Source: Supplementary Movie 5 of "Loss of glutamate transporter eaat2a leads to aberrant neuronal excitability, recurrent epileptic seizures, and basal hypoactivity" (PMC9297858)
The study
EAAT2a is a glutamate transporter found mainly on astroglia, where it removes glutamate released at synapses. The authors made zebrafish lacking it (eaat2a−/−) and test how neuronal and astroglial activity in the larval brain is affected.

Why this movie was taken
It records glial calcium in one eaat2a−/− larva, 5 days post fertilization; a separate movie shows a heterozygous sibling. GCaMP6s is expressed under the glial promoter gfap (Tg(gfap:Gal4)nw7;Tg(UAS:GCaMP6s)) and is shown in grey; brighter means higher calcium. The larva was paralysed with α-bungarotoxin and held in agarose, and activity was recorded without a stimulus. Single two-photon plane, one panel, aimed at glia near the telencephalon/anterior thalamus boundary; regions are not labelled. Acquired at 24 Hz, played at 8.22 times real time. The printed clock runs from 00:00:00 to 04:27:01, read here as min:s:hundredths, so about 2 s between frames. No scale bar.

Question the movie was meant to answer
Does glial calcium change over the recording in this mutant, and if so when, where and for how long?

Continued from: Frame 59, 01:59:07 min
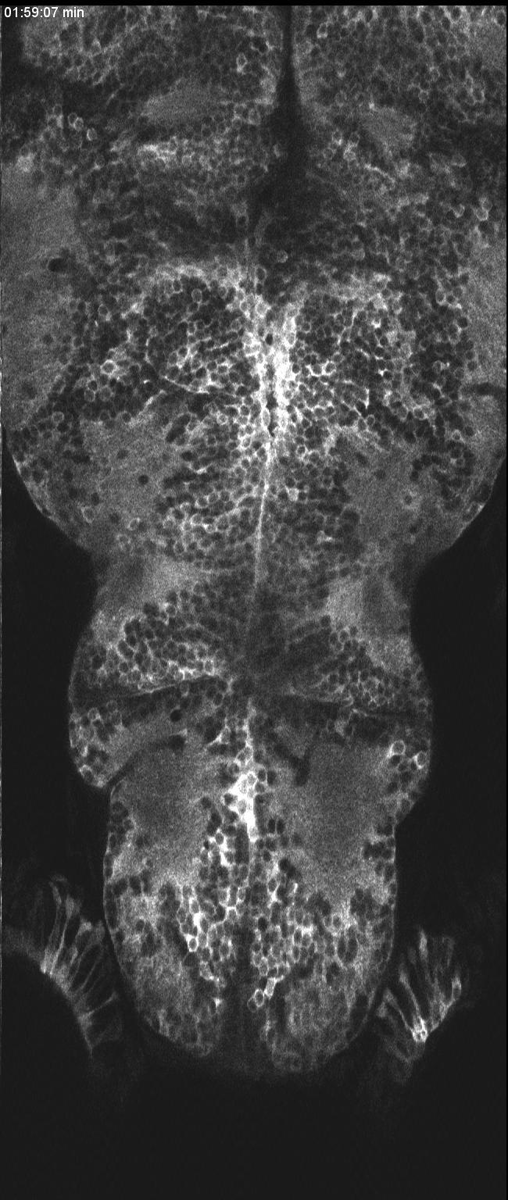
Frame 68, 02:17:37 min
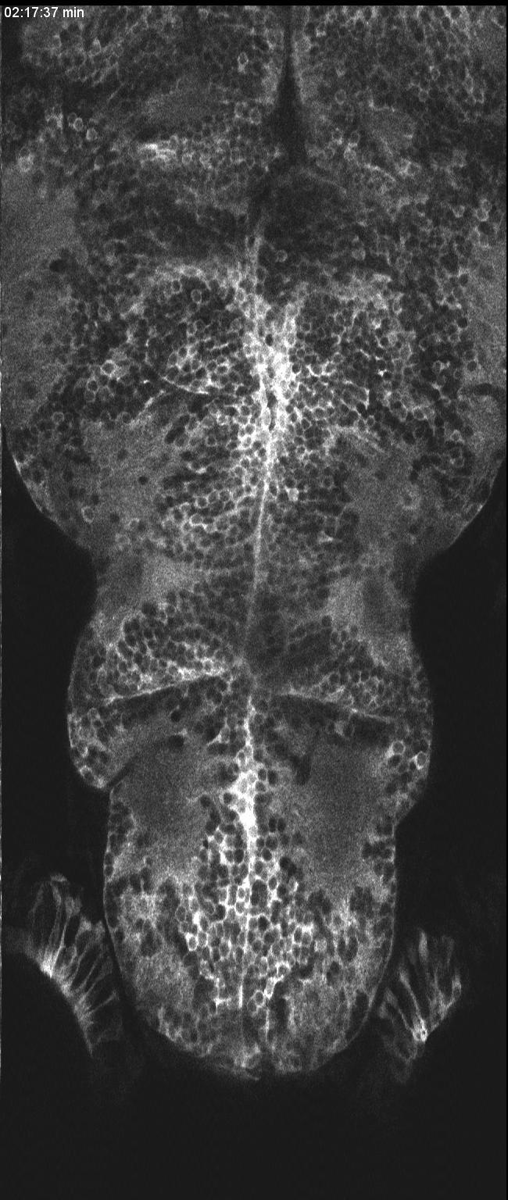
Nearly a minute after the surge began, the front midline, dark until now, is recruited from back to front. GCaMP6s lengthens the bright column from about 2:03, a thin midline line appears ahead of it by 2:05 and brightens through 2:11, and signal reaches the front tip by 2:15. This fits radial astroglia lining the midline responding late, after the hemispheres on either side. The dark stripe between the hemispheres disappears because this tissue lights up: it already carried faint reporter signal at rest. The telencephalon's outline keeps its width, so the movie gives no clear sign of swelling. Cells in one presumed olfactory pit also brighten and change outline, so focus drift may add some signal at the tip.

Thin processes along the edges of both boundary bands brighten steadily, supporting late glial recruitment there. Ventricular astroglia and the telencephalic column are near their peak and level. Diffuse neuropil, in contrast, is past its maximum: it falls first and most in the rear brain and softens in the midbrain, thalamus and telencephalon. Recovery is thus starting in neuropil, where the second rise began, while glial calcium holds, consistent with lasting drive from poorly cleared glutamate or with continuing store release.

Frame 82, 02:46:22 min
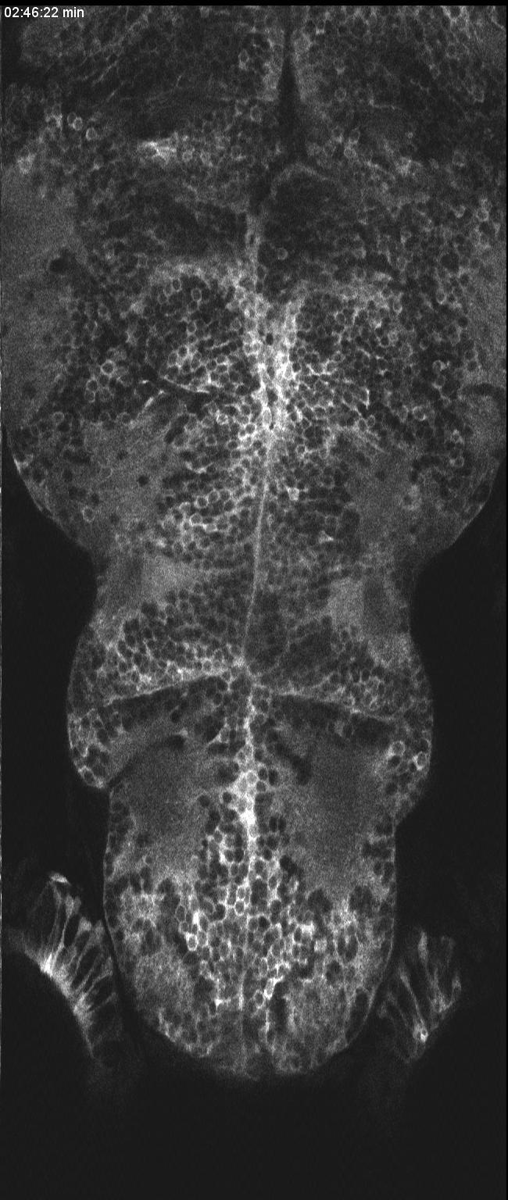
The mutant's brain is now slowly recovering, with no clear new region recruited, and the rear leads. GCaMP6s in rear-brain neuropil loses nearly half of its remaining signal between 2:17 and 2:46, whereas midbrain, thalamic and telencephalic neuropil dim only by about a tenth. From about 2:21 the ventricular astroglia also fall gradually, their merged signal resolving into individual cells by 2:46, and their side processes fade. The telencephalic column and the processes along the boundary bands decline by a similar modest amount. The two presumed olfactory pits do not agree, one dimming while the other brightens slightly, so they point to focus drift and cannot be used to rule out bleaching. The strong regional differences in the brain's decline are the better argument that calcium itself is falling.

The fall takes tens of seconds, far slower than GCaMP6s's own decay, so calcium is probably being cleared slowly. Pumps returning it to stores or exporting it may be overtaking a weakening drive as firing subsides and remaining transporters remove glutamate.

Recovery is incomplete: nearly 90 s after onset, the ventricular cells and column remain well above their starting level.

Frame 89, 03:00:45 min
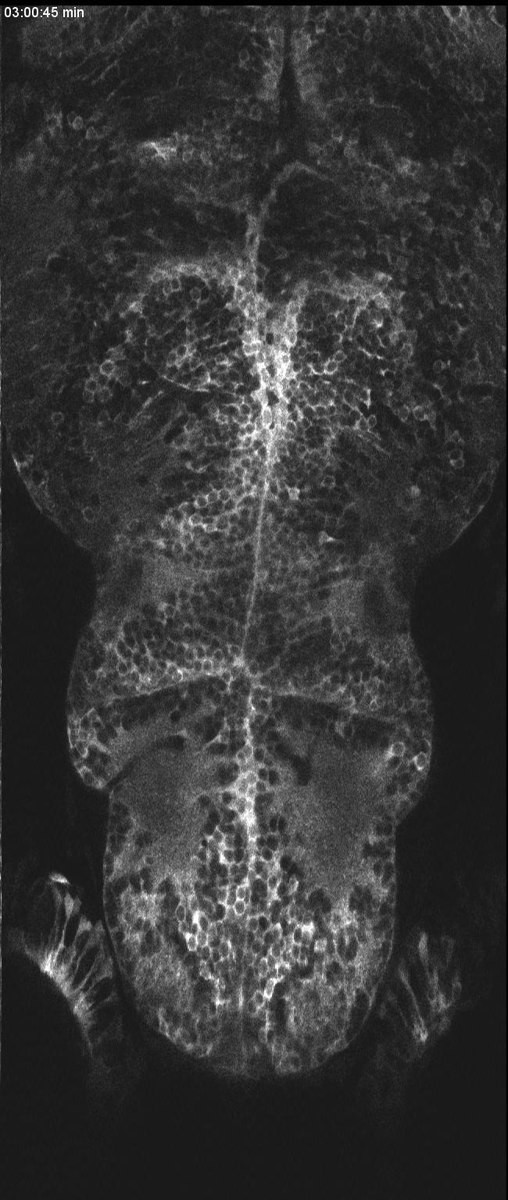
Recovery now splits by compartment: the lateral midbrain/thalamic neuropil shuts down while astroglia along the ventricle hold their calcium. On both sides, diffuse GCaMP6s falls progressively, most clearly from about 2:48 to 2:58, losing more than half in the midbrain, and the patches just behind the telencephalic boundary and many scattered lateral rings dim too. Ventricular cells stay bright, and the lining curving around the rear of the medial cell masses becomes clearer against its darkening surroundings, so their earlier decline has stalled.

As the neuropil darkens, thin strands running outward through it, probably radial astroglial processes, stand out. This supports the view that much of the diffuse signal was in reporter-carrying neurites, now falling silent along with the lateral cell bodies. Fine glial processes clearing calcium faster than their cell bodies remains possible.

Telencephalic neuropil changes little and the midline column falls only slightly, so the shutdown is regional. Glial calcium apparently outlasts local neuronal drive, perhaps through continuing store release.

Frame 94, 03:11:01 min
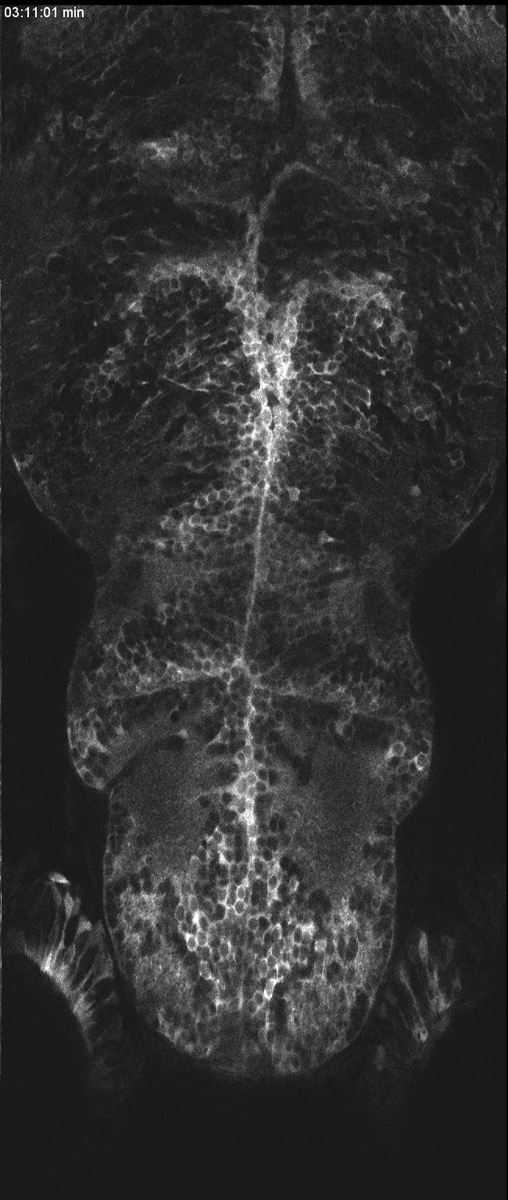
The shutdown of the midbrain/thalamic neuropil continues and spreads forward, while calcium in the ventricular astroglia still holds almost two minutes after onset. Between the ventricular cells and the boundary, GCaMP6s falls gradually in the diffuse neuropil on both sides and in many packed, ring-shaped cells. The decline has no abrupt step, which suggests calcium is being cleared as activity dies away. The neuropil just in front of the boundary now also dims modestly, so the telencephalon is beginning to follow.

The thin midline strand persists as its surroundings darken, and the ventricular lining around the medial cell masses stays bright. This sustains the split between compartments: radial glial cell bodies and midline processes probably keep calcium high through continued store release or slow extrusion, after nearby neuronal drive has weakened. Lingering glutamate could prolong this, but the movie cannot show it. Medial telencephalic cells and neuropil near the olfactory end remain raised, so recovery is still incomplete, and no new surge appears.

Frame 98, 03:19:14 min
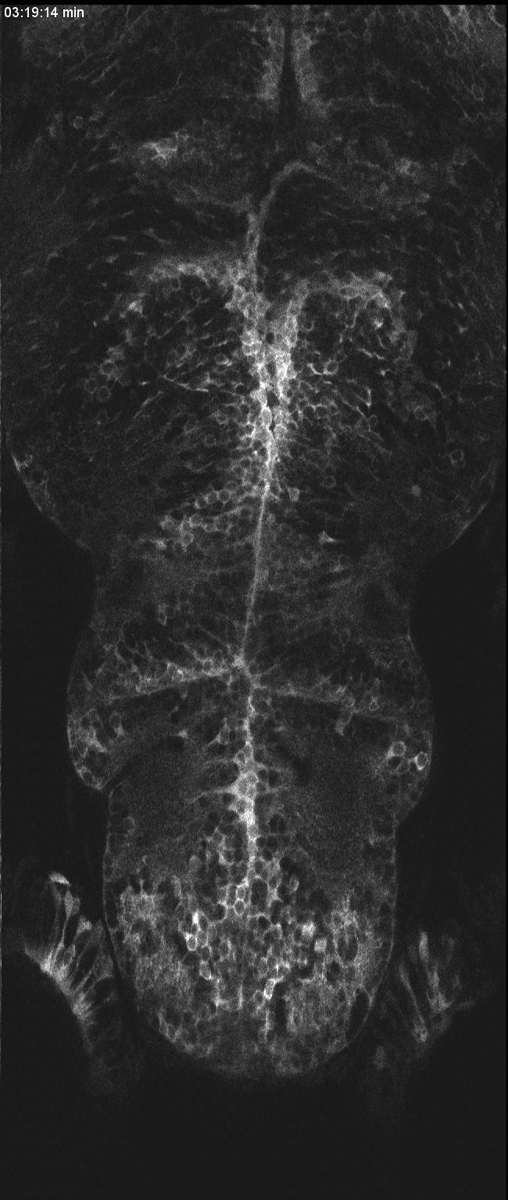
The telencephalon now repeats the split seen in the midbrain/thalamus: its neuropil quiets while the midline astroglia hold their calcium. Between 3:11 and 3:19, GCaMP6s falls gradually in the diffuse neuropil on both sides of the column, and many medial ring-shaped cells dim modestly. The column stays bright, and its side processes stand out more clearly as they curve between dark, unlabelled cell bodies.

This shutdown trails the midbrain/thalamic one by roughly 15–20 s, so recovery is moving forward in the same order as recruitment. Probably much of the fading signal came from reporter-carrying neurites falling silent, while store release or slow calcium extrusion keeps the astroglial bodies high; faster clearance in fine glial processes remains possible.

Patchy neuropil near the olfactory end declines less and remains raised. Ventricular astroglia also stay bright, so two minutes after onset, glial recovery remains incomplete.

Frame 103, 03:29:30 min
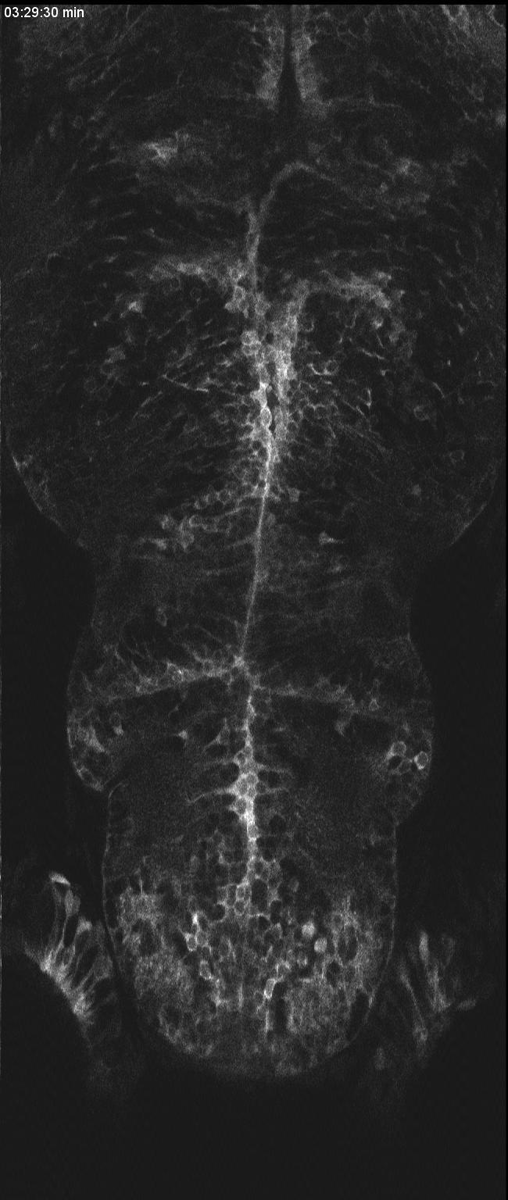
The ventricular astroglia, which had held their calcium while the neuropil fell silent, now begin to recover as well. From 3:19 to 3:29, GCaMP6s declines gradually along the midbrain/thalamic ventricle and the lining around the rear of the medial cell masses. Packed cells a few rows from the midline fade more clearly than the innermost row, which stays bright. Those outer cells may be neurons or immature cells shutting down, while radial glia at the ventricle clear calcium more slowly.

The telencephalon follows the same pattern: its neuropil darkens further and medial rings weaken, yet the midline column and its side processes dim only slightly. Neuropil patches at the olfactory end, perhaps glomerular, also soften but remain raised. The presumed olfactory-pit cells change little over this interval, so bleaching is an unlikely main cause.

Smooth decline without renewed surges suggests that drive is waning and calcium removal is gaining ground, even without EAAT2a. The ventricular cleft shows again as a dark slit while its lining dims, so its earlier narrowing is reversing along with the calcium rise.

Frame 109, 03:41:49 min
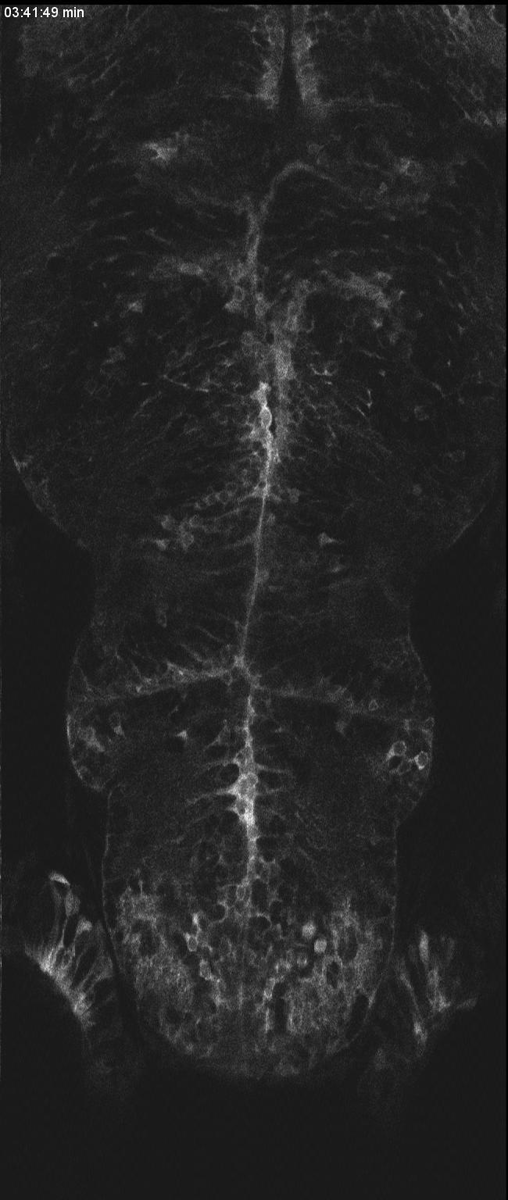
The ventricular astroglia are now clearing calcium in earnest, but neighbouring cells recover at different rates. From 3:29 to 3:41, GCaMP6s falls smoothly along the midbrain/thalamic ventricle. The rear of this stretch, the lining around the medial cell masses and many fine side processes lose the most. The innermost row, which I described as holding at 3:29, is now fading too, except for a short chain of cells beside the cleft, mainly on one side, and the thin midline strand ahead of it.

This patchiness suggests that each cell's own balance of store release, calcium entry and pumping sets its recovery, though the persistent cells may simply express more reporter. The telencephalic column dims only slightly and neuropil at the olfactory end softens, so recovery still lags toward the front. Nearly two and a half minutes after onset, calcium removal is outpacing any remaining drive even without EAAT2a, and no new surge appears.

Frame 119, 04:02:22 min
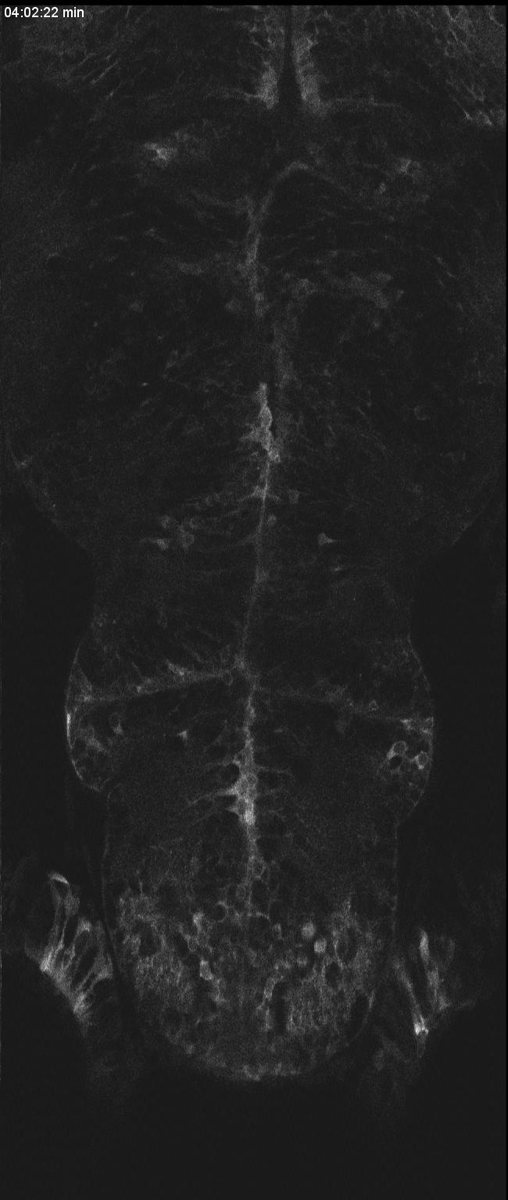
Calcium clearance now reaches the most persistent ventricular astroglia, almost two and three-quarter minutes after onset. From 3:41 to 4:02, GCaMP6s falls smoothly along the midbrain/thalamic midline. The side processes sink almost into background, and the lining around the medial cell masses fades strongly. The short chain beside the cleft dims last and remains the brightest part of this stretch, so its earlier persistence was not just strong reporter expression; calcium there had stayed raised and is now falling. Pumping and export are probably outrunning a nearly spent drive, with other transporters perhaps having removed much of the glutamate.

The telencephalic column now declines more clearly too, though it keeps its short side processes, and neuropil at the olfactory end softens but stays raised.

Against this trend, a thin edge at the lateral end of one boundary band brightens by about 3:47 and persists, with a weaker gain opposite. This could be late calcium in glial endfeet at the brain surface. But some cells in one presumed olfactory pit also brighten, and a slight focus shift could explain both.

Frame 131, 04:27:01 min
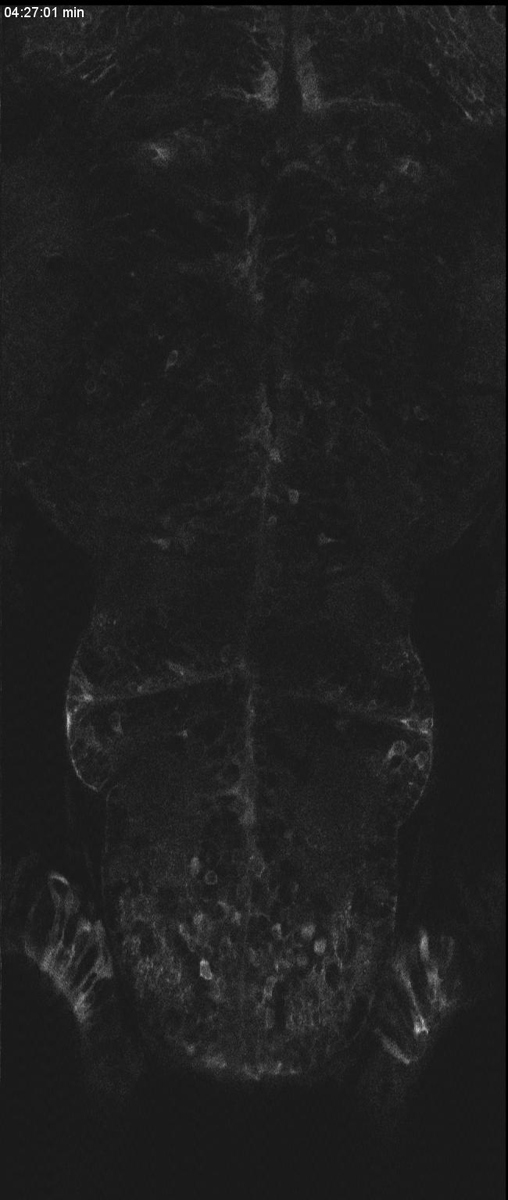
The last strongly active astroglia now return close to rest, just over three minutes after onset. From 4:02 to 4:27, GCaMP6s falls smoothly in the telencephalic column, whose side processes almost vanish, and the persistent ventricular chain sinks to a faint strand. Calcium pumping and export have probably outlasted the drive, so this mutant brain can end such an event without EAAT2a. Recovery is not complete: the column, boundary-band edges and neuropil at the olfactory end remain above their starting level.

A few isolated round cells become visible beside the midline, in the midbrain/thalamus and in the telencephalon, some brightening as their surroundings fade. They may be neurons resuming individual activity, but slow focus drift is plausible, since new structure also appears in one presumed olfactory pit.

Overall, over a minute of quiet gave way to a fast, probably neuronal surge, followed by a delayed glial response lasting minutes. One mutant larva alone cannot show that losing EAAT2a caused it.

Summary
Radial astroglia line the ventricles and midline and send processes through the neuropil, where they clear transmitter and potassium. In this larva, which lacks EAAT2a, GCaMP6s stayed near background for 1:16, apart from small pulses in the telencephalon, several of them on both sides at once, and a few local foci. At 1:16 calcium rose at one lateral margin of the presumed midbrain, and by 1:18 on both sides of the midbrain, thalamus and, weakly, the rear brain. Neuropil led; packed, ring-shaped cells, probably reporter-carrying neurons or immature cells, followed by 1:20. Astroglial-looking cells joined later: a branched cell at the telencephalic midline from about 1:24, then the ventricular lining, which was still brightening past 1:42. A second rise then swept from rear to front, reaching half-height at about 1:39 in the rear brain, 1:43–1:45 in the midbrain, 1:51 in the telencephalon and 1:55–1:59 at the olfactory end; the front midline lit up by 2:15. Recovery ran in the same direction, from the rear neuropil before 2:46 to the olfactory end after 3:20, while midline astroglia stayed bright past 3:11 and neared rest only by 4:27. Probably, intense firing loaded glia with glutamate and potassium, and pumps and remaining transporters slowly restored calcium.

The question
Yes, with one prolonged event. Calcium was low until 1:16, involved most of the imaged brain by 1:59, and was mostly back to rest at 4:27, about three minutes after onset. The most secure glial response was along the ventricle and telencephalic midline: it began about 6–8 s after the surge, peaked near 2:07 and stayed above half of its peak for about two minutes. Frames at 0:00, 1:16, 1:30, 1:59, 3:11 and 4:27 show this. Timing and regional extent are clear, but the answer is partial for glia specifically: in this line the ventricular midline is glial, while cells elsewhere overlap with neurons (PMC6707163). The heterozygous sibling's movie, over the same time, shows flickering cells near the olfactory end but no such event. One larva of each genotype cannot show how often events occur or that losing EAAT2a caused this one.

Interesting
First, neuropil and packed rings responded first, while midline astroglia rose seconds later. Neuronal discharge may drive the glial response. I am fairly confident of the order in this plane, but not of cell identity. Two-colour imaging with a red neuronal calcium indicator, plus post-hoc glial and neuronal staining, would test it.

Second, the event had two steps: a near-simultaneous surge, then a symmetrical rise travelling from rear to front over about 20 s. The timing is measured; the cause is a guess. It could be renewed neuronal firing, glial spread or a spreading depolarization, which can be induced in zebrafish tectum (PMC12540463). Recording the local field and slow potential at two sites during imaging would separate firing from depolarization.

Third, ventricular and midline astroglia kept high calcium after surrounding neuropil dimmed. Store release or slow extrusion might outlast neuronal drive, though fine glial processes could simply clear faster. The split is clear; its mechanism is a guess. Blocking IP3 receptors or glutamate receptors after onset, alongside imaging extracellular glutamate with iGluSnFR, would separate these ideas.

